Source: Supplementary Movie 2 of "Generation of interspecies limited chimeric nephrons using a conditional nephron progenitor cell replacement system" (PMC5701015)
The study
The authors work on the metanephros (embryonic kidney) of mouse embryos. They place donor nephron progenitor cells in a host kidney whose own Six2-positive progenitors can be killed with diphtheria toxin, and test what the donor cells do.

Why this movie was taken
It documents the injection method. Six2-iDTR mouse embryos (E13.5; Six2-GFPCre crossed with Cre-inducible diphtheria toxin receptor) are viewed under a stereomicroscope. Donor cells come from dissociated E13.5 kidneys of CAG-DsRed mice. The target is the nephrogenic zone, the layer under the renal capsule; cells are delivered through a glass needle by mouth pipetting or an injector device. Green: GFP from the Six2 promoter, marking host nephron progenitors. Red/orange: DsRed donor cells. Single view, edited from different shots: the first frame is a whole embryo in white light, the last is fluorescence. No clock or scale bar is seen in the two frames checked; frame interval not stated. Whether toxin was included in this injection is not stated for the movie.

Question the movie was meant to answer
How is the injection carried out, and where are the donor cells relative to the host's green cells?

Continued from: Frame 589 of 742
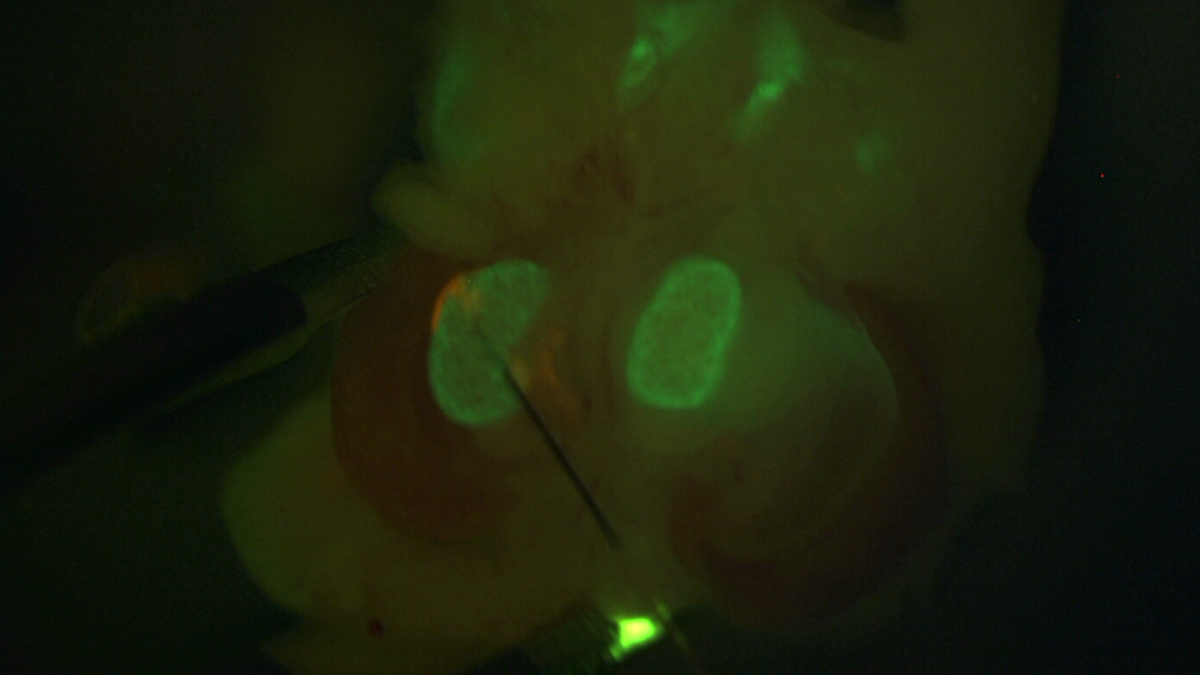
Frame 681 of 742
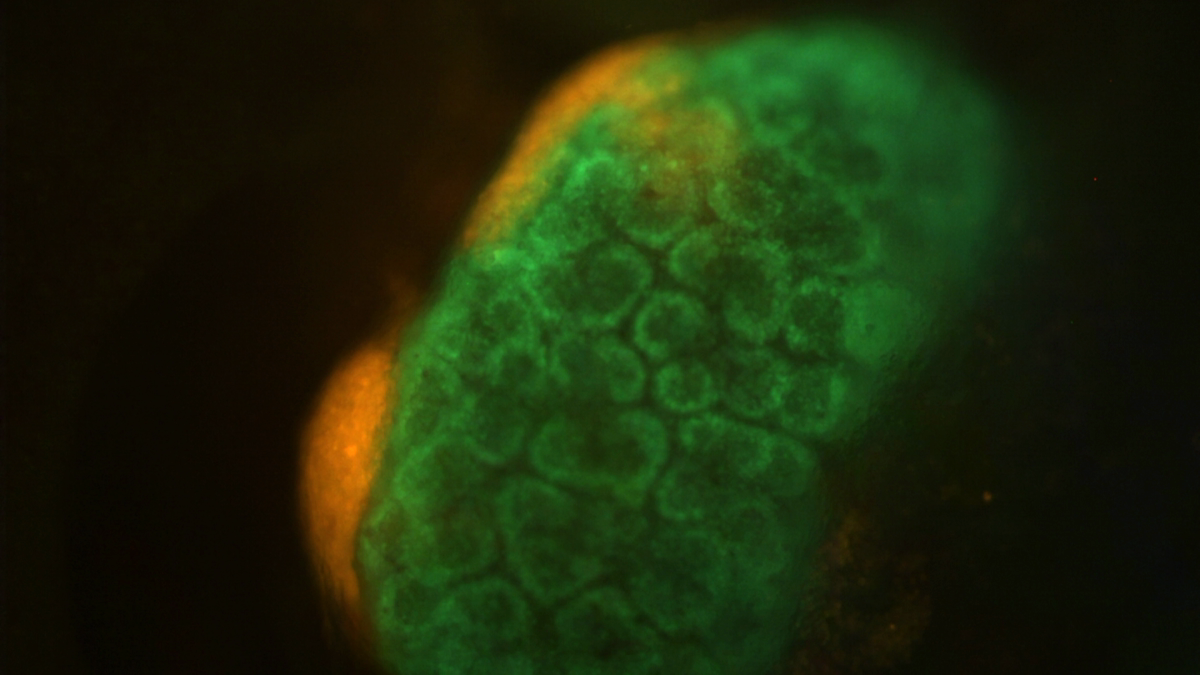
The injected kidney keeps its donor cells once the needle is gone: the DsRed crescent stays along the lateral, tailward rim at nearly the same length. The medial patch, however, is larger, extends farther headward and resolves into clumps of granular cells outside the organ, beside a concave, progenitor-free edge. Cells probably escaped along the needle's path at the hilum as it was withdrawn, although sharper focus may account for part of the apparent growth. This supports leaked cells rather than lost progenitors there.

Closer up, the caps resolve. Six2-GFP cells form rings and lobed loops around darker centres, probably ureteric bud tips, with thin dark seams of probable stroma between neighbouring caps. Donor cells form a band just outside this layer, and a diffuse patch overlaps a few caps. The band, that patch and the medial clumps match the wider view, so this is probably the same kidney. A second, denser mass bulges farther headward along the lateral rim with a smooth outline, as if held beneath lifted capsule. It was absent from the wider view, so it was probably injected between shots.

Donor cells thus lie against the niche, largely segregated from host progenitors. The intact rings show no obvious host-cell loss, but say nothing about later toxin killing or donor integration.

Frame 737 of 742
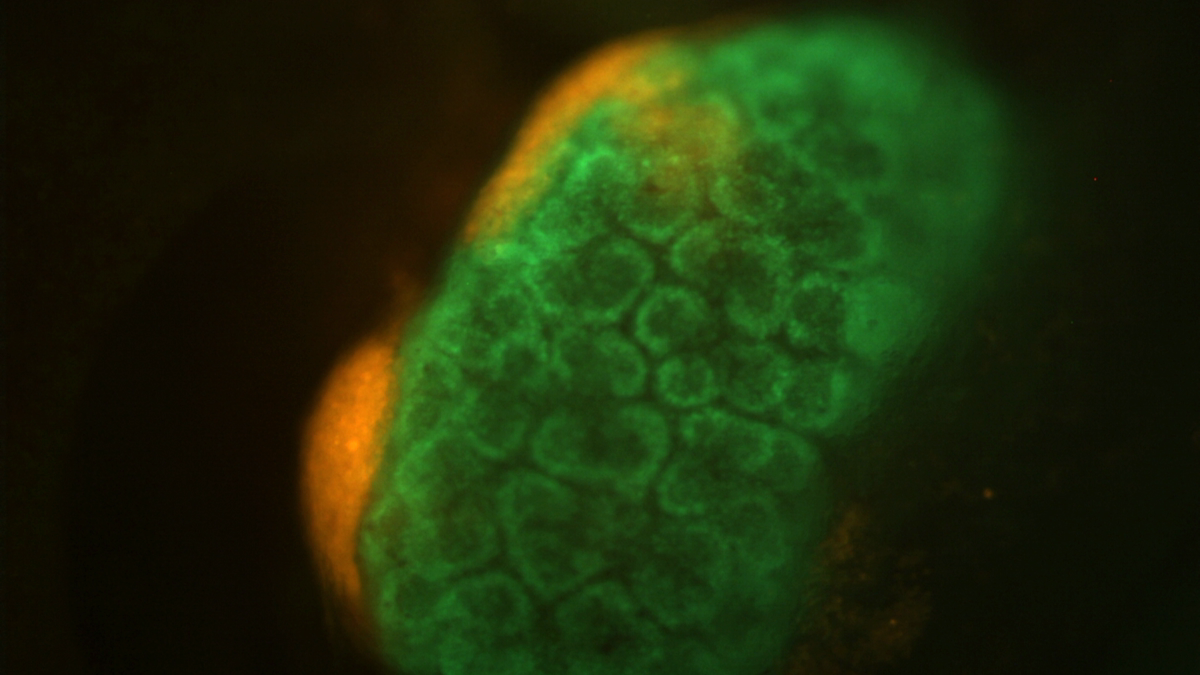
The injected kidney does not visibly change over this interval: the DsRed band, the denser bulge and every Six2-GFP cap keep their outlines. The hold consists of several successive live exposures in which the whole kidney drifts very slightly together, while the donor areas stay constant to within about 1%. The donor masses are therefore no longer spreading, which fits cells settled in a pocket once the injection pressure is gone. The hold is too brief to test how firmly the capsule retains them, or whether cells migrate, which would probably take hours.

Some caps form simple rings while others are broad, two-lobed loops, probably because the bud tips they surround are at different points in branching. Where DsRed overlaps a few caps, a view from above cannot separate donor cells lying over the progenitors from cells mixed among them. In neonatal mouse kidneys, donor cells injected under the capsule were mixed into host caps two days later (PMC10613230). The movie ends long before such a step could be seen, with donor cells against the nephrogenic zone, most likely under the capsule, and the host progenitors still in place. Whether donors enter the caps remains untested here.

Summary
An E13.5 metanephros grows through reciprocal signalling. From other work, Six2-positive progenitors cap each ureteric bud tip, secrete GDNF to drive its branching, and are renewed by Wnt9b from the bud (PMC6281319). The movie follows access to this niche. The intact host embryo (frame 1) already shows facial Six2-GFP (by frame 67). The headless trunk is cut across and its thoracic back, with ribs and spine, is peeled off the viscera (about frames 81–257), which loose embryonic mesenchyme permits. Six2-GFP identifies two kidneys, still attached to the hind trunk, by frame 353. A needle touches one and then lies across it with its tip near the lateral rim by frame 449. A small DsRed spot marks its tip at frame 481, and successive held views show this lengthening into a crescent along the lateral rim, about two-fifths of the kidney's length, by frame 589. Once the needle is gone, a DsRed patch outside the medial edge is larger than before (frames 589–681). By frames 681–737 the caps resolve as GFP rings and loops around dark centres, probably bud tips, with donor cells along the outer edge. Donor spread follows injection flow. Neither migration, integration nor toxin-induced killing is seen.

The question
The movie answers it partly. The technique is fairly clear: the kidneys are exposed in place from the dorsal side by removing the back, and a fine needle coming from across or near the midline enters the medial part of one kidney and runs toward its lateral rim (frame 449). Its outline fades within the GFP area, so the tip is probably inside the organ (frame 481). Donor cells are released near the lateral, tailward rim (frames 481–589). Afterwards they form a band and a smooth bulge just outside the Six2-GFP caps, with a diffuse patch overlapping a few caps (frames 681–737). Subcapsular placement is likely but unproven, because one view from above cannot give depth or separate overlying cells from mixed ones. Some cells leaked at the medial edge, probably in part as the needle was withdrawn. The frames do not show whether mouth pipetting or a device drove the injection.

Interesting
1. Six2-GFP also marks face, probably craniofacial mesenchyme (frame 67), and patches near the hindlimb bases (frame 353). If Cre is active there, toxin would kill these cells too. I am confident of the signal, less of the cell type. Test with GFP, receptor and lineage-marker staining, and toxin-treated explants.

2. Caps range from simple rings to broad two-lobed loops within one kidney (frames 681–737), probably because neighbouring tips branch asynchronously. Donor cells might meet niches of different receptivity. The shapes are clear; viewing angle could contribute. Test with live imaging of a ureteric bud reporter, scoring donor entry by tip stage.

3. Donor cells form a thin band in one place and a compact, smooth bulge in another (frame 737), suggesting that capsule attachment differs locally or that injected volumes did. This is tentative, since the bulge's injection was not seen, and leakage at the hilum makes the retained dose uncertain. Test with measured volumes, capsule and laminin staining, and confocal sections, then track which deposit contributes more cells to caps.

